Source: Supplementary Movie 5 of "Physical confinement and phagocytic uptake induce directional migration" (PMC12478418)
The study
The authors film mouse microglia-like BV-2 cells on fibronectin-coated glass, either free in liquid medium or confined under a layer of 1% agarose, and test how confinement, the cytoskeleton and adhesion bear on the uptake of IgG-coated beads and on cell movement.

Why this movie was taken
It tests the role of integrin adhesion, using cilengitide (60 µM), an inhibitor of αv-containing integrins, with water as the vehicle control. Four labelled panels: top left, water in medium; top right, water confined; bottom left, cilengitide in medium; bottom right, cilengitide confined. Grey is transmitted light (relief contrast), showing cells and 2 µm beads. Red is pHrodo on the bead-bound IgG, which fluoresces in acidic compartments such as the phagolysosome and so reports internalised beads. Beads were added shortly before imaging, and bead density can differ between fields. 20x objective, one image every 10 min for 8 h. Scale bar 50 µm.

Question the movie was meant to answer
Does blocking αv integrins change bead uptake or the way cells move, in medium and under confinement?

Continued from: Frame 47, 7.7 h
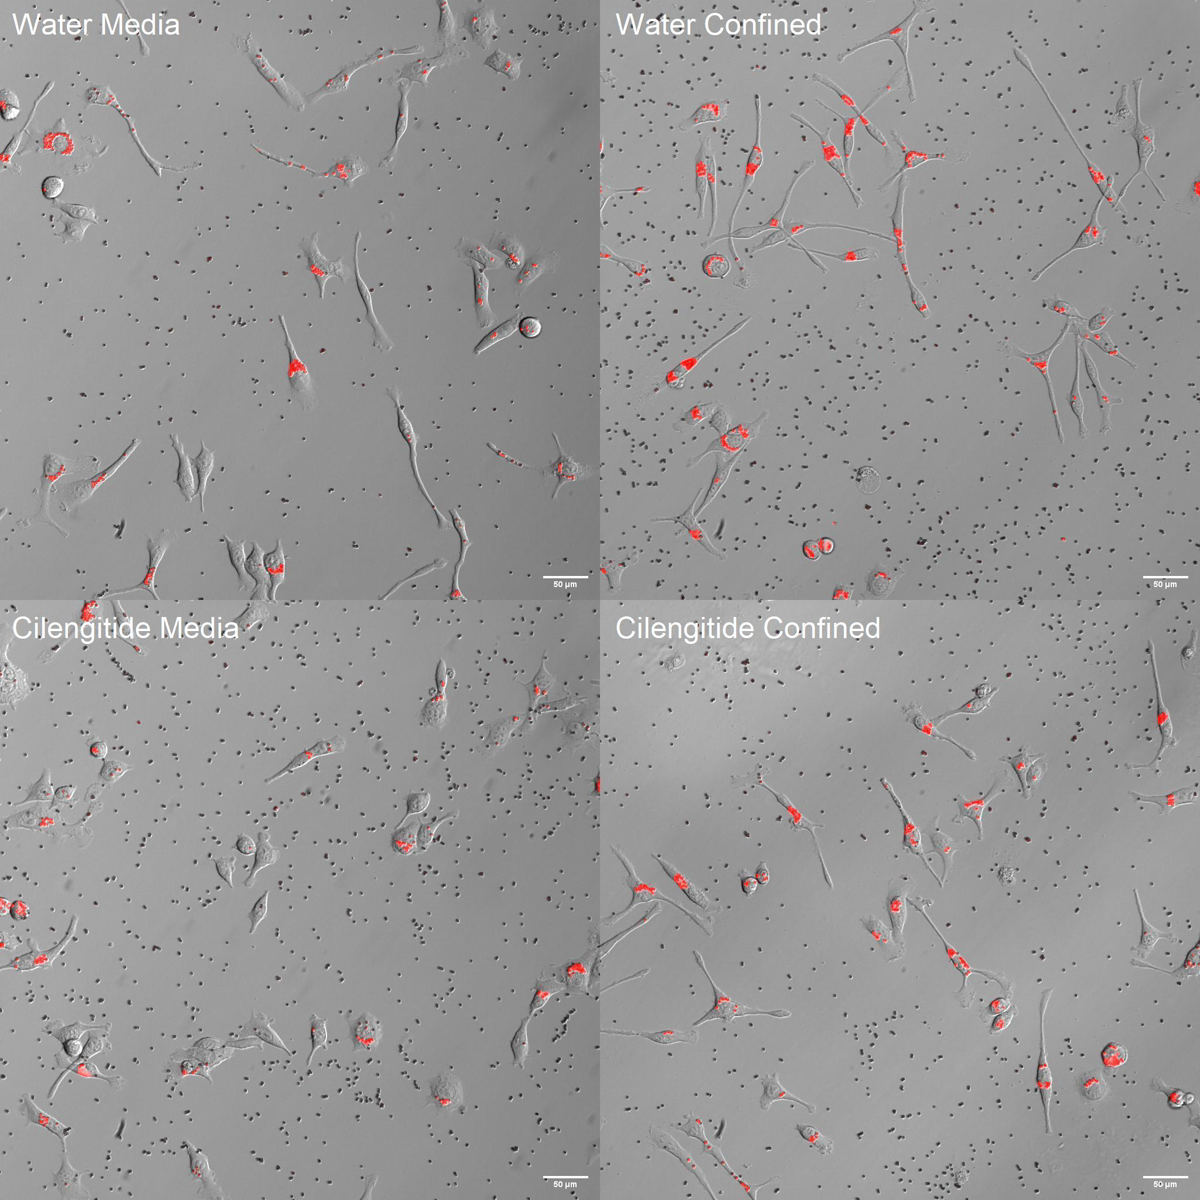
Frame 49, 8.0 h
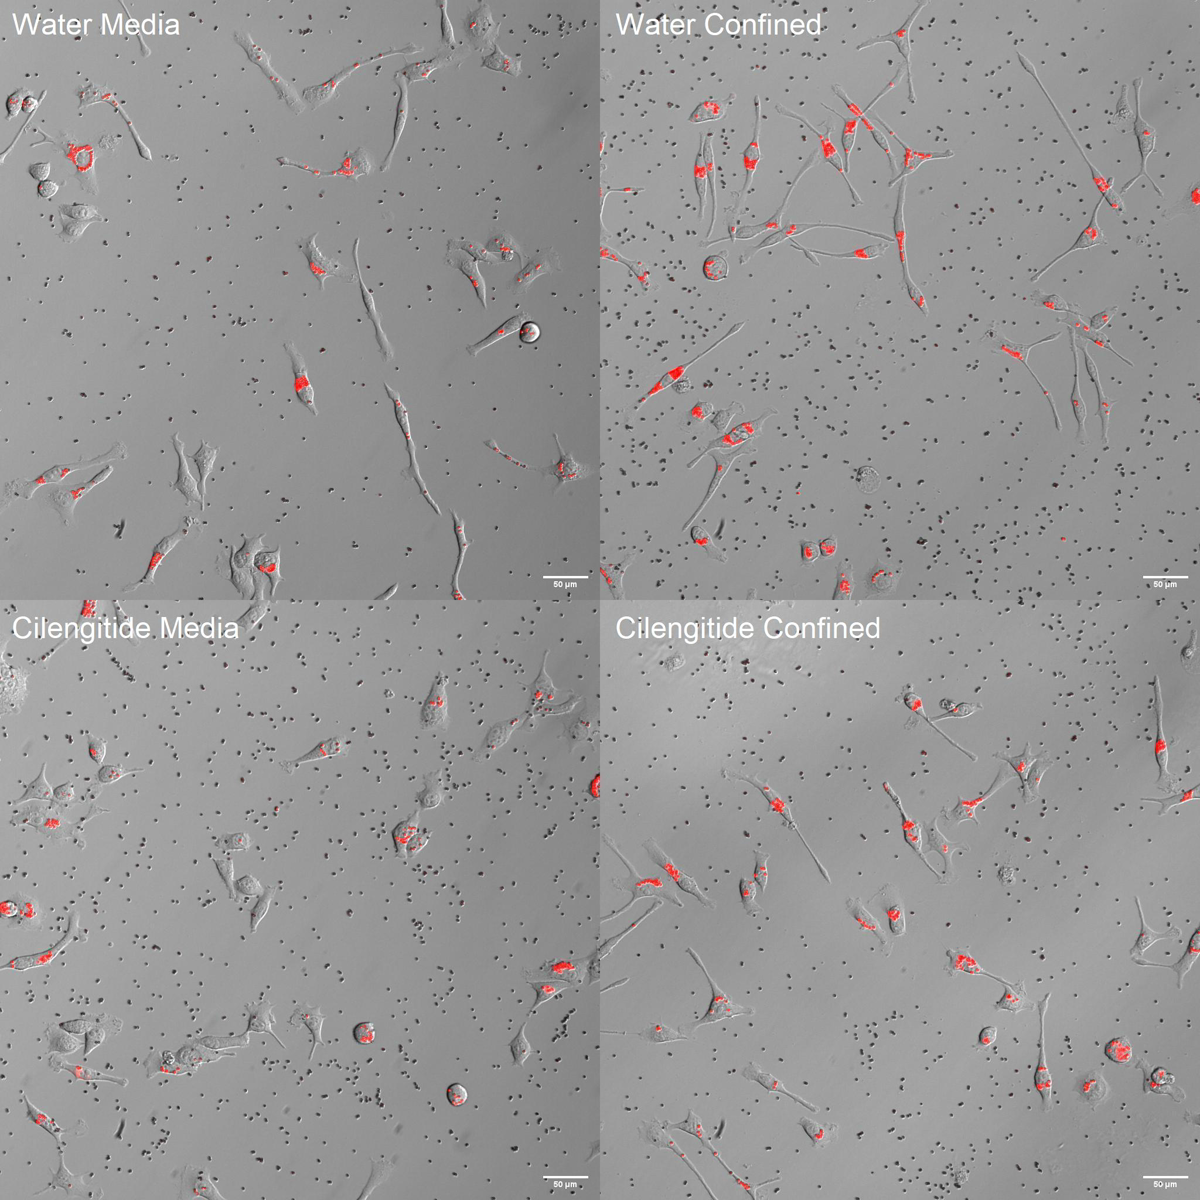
Cells under αv block are still taking apart and rebuilding adhesions as the movie ends. Under agarose with cilengitide, a doublet still compact at 7.7 h, probably the slow pair formed by 6.8 h, opens into two elongated cells, mostly within 10 minutes. Its re-adhesion was therefore delayed rather than blocked.

The treated branched cell keeps its body in place until 8.0 h but withdraws its long process on the side away from the daughters after 7.8 h, probably by actomyosin contraction, and broadens into a ruffled edge. The daughter it touches flattens while the sister separates, again without engulfment.

Two treated cells in medium round into spheres, probably for mitosis, as two water spheres there become doublets. Little new uptake is evident.

Across 8 hours, αv function appears dispensable for Fcγ-driven uptake, division and migration here, in medium and under agarose. Modest rate differences remain untested, given unequal bead encounter and possibly incomplete block.

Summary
BV-2 cells bind IgG beads, presumably through Fcγ receptors, wrap them with actin-driven membrane and acidify the phagosomes, which brightens pHrodo. Under agarose, with or without cilengitide, pHrodo spots appear in several cells at 0.0 h and most by 1.5 h; filling then slows but continues, with a pause between about 3.3 and 5 h in drug, as cells compact their cargo. Cells in medium fill later as beads settle, with clear uptake by 1.0-1.5 h and gains to about 6.5 h in water and 7 h in drug, partly because laden cells enter the field. One treated cell collects beads at its broad front, where pHrodo brightens within 10-20 minutes; other treated cells gain spots along processes. Clusters then usually lie near the cell centre, probably through microtubule transport.

All four conditions also contain dividing cells: they round, cleave and re-spread, with division prominent around 6.3 h. Rounding to cleavage takes 10-30 minutes in water medium, 20-50 in confined water, 20-70 in treated medium and 20-80 in confined drug, where one more cell needs about 3 h. Phagosomes often enter both daughters. Treated cells keep reshaping and crawling, including one confined cell that moves about 75 µm between 2.5 and 3.5 h. Cilengitide also binds α5β1 at nanomolar affinity [PMC3267166], so the remaining grip may come from receptors using other sites, such as α4β1 or β2 integrins, or from incomplete block.

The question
The movie answers partly. αv block does not abolish uptake or movement, in medium or under agarose: treated cells in both settings hold pHrodo by 1.5 h, and treated cells move and change shape through 8.0 h. At 4.5 h the pHrodo-positive area in drug is about 70% of its water control in both settings; in medium the drug field catches up by 6.3 h, while under agarose it stays near two thirds, in a field with about 40% fewer settled beads at the start. This fits a modest delay, fewer beads or chance between single fields, and cannot show a drug effect. Confined cells lead in both pairs here, even in drug where more beads have settled in medium by 4.5 h. In the companion untreated movie, however, the medium field catches the confined one by about 3 h and ends far ahead as many more beads settle there, so the early lead is better supported than a lasting benefit of confinement. Modest changes in uptake, speed or persistence need cell counts, tracking and replicate fields, and nothing here shows that block was complete.

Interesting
Phagosomes persist through mitosis and are shared, sometimes unevenly (doublets near 3.0 and 6.3 h). This could dilute digestive load or make sisters differ in later appetite. Sharing is clear; any consequence is a guess. Track sister pairs and offer them beads of a second colour.

Some treated cells stay round unusually long before cleaving: one in medium for about 70 minutes, and one laden confined cell from about 4.0 to 7.2 h, two-lobed for much of that time. Integrin adhesion can support cytokinesis in other cells [PMC9791049], but heavy cargo, the roof or chance could also explain it. I am sure of the delays, unsure of the cause. Time many divisions with and without drug and beads, with chromatin labelled.

Granular round bodies, probably dead cells, are touched but not visibly eaten. Several lie in place under agarose from 0.0 to 8.0 h. A water cell packed with beads reaches one at about 7.0 h, crawls over it and leaves it behind by 8.0 h; a treated cell picks up a small one at about 2.0 h and still carries a granular body at its surface at 8.0 h. IgG uptake and corpse clearance may be separately controlled, or old corpses may lack signals for engulfment. I am fairly sure of the contacts, unsure the bodies are dead. Test with propidium iodide and annexin V, and add labelled apoptotic cells.

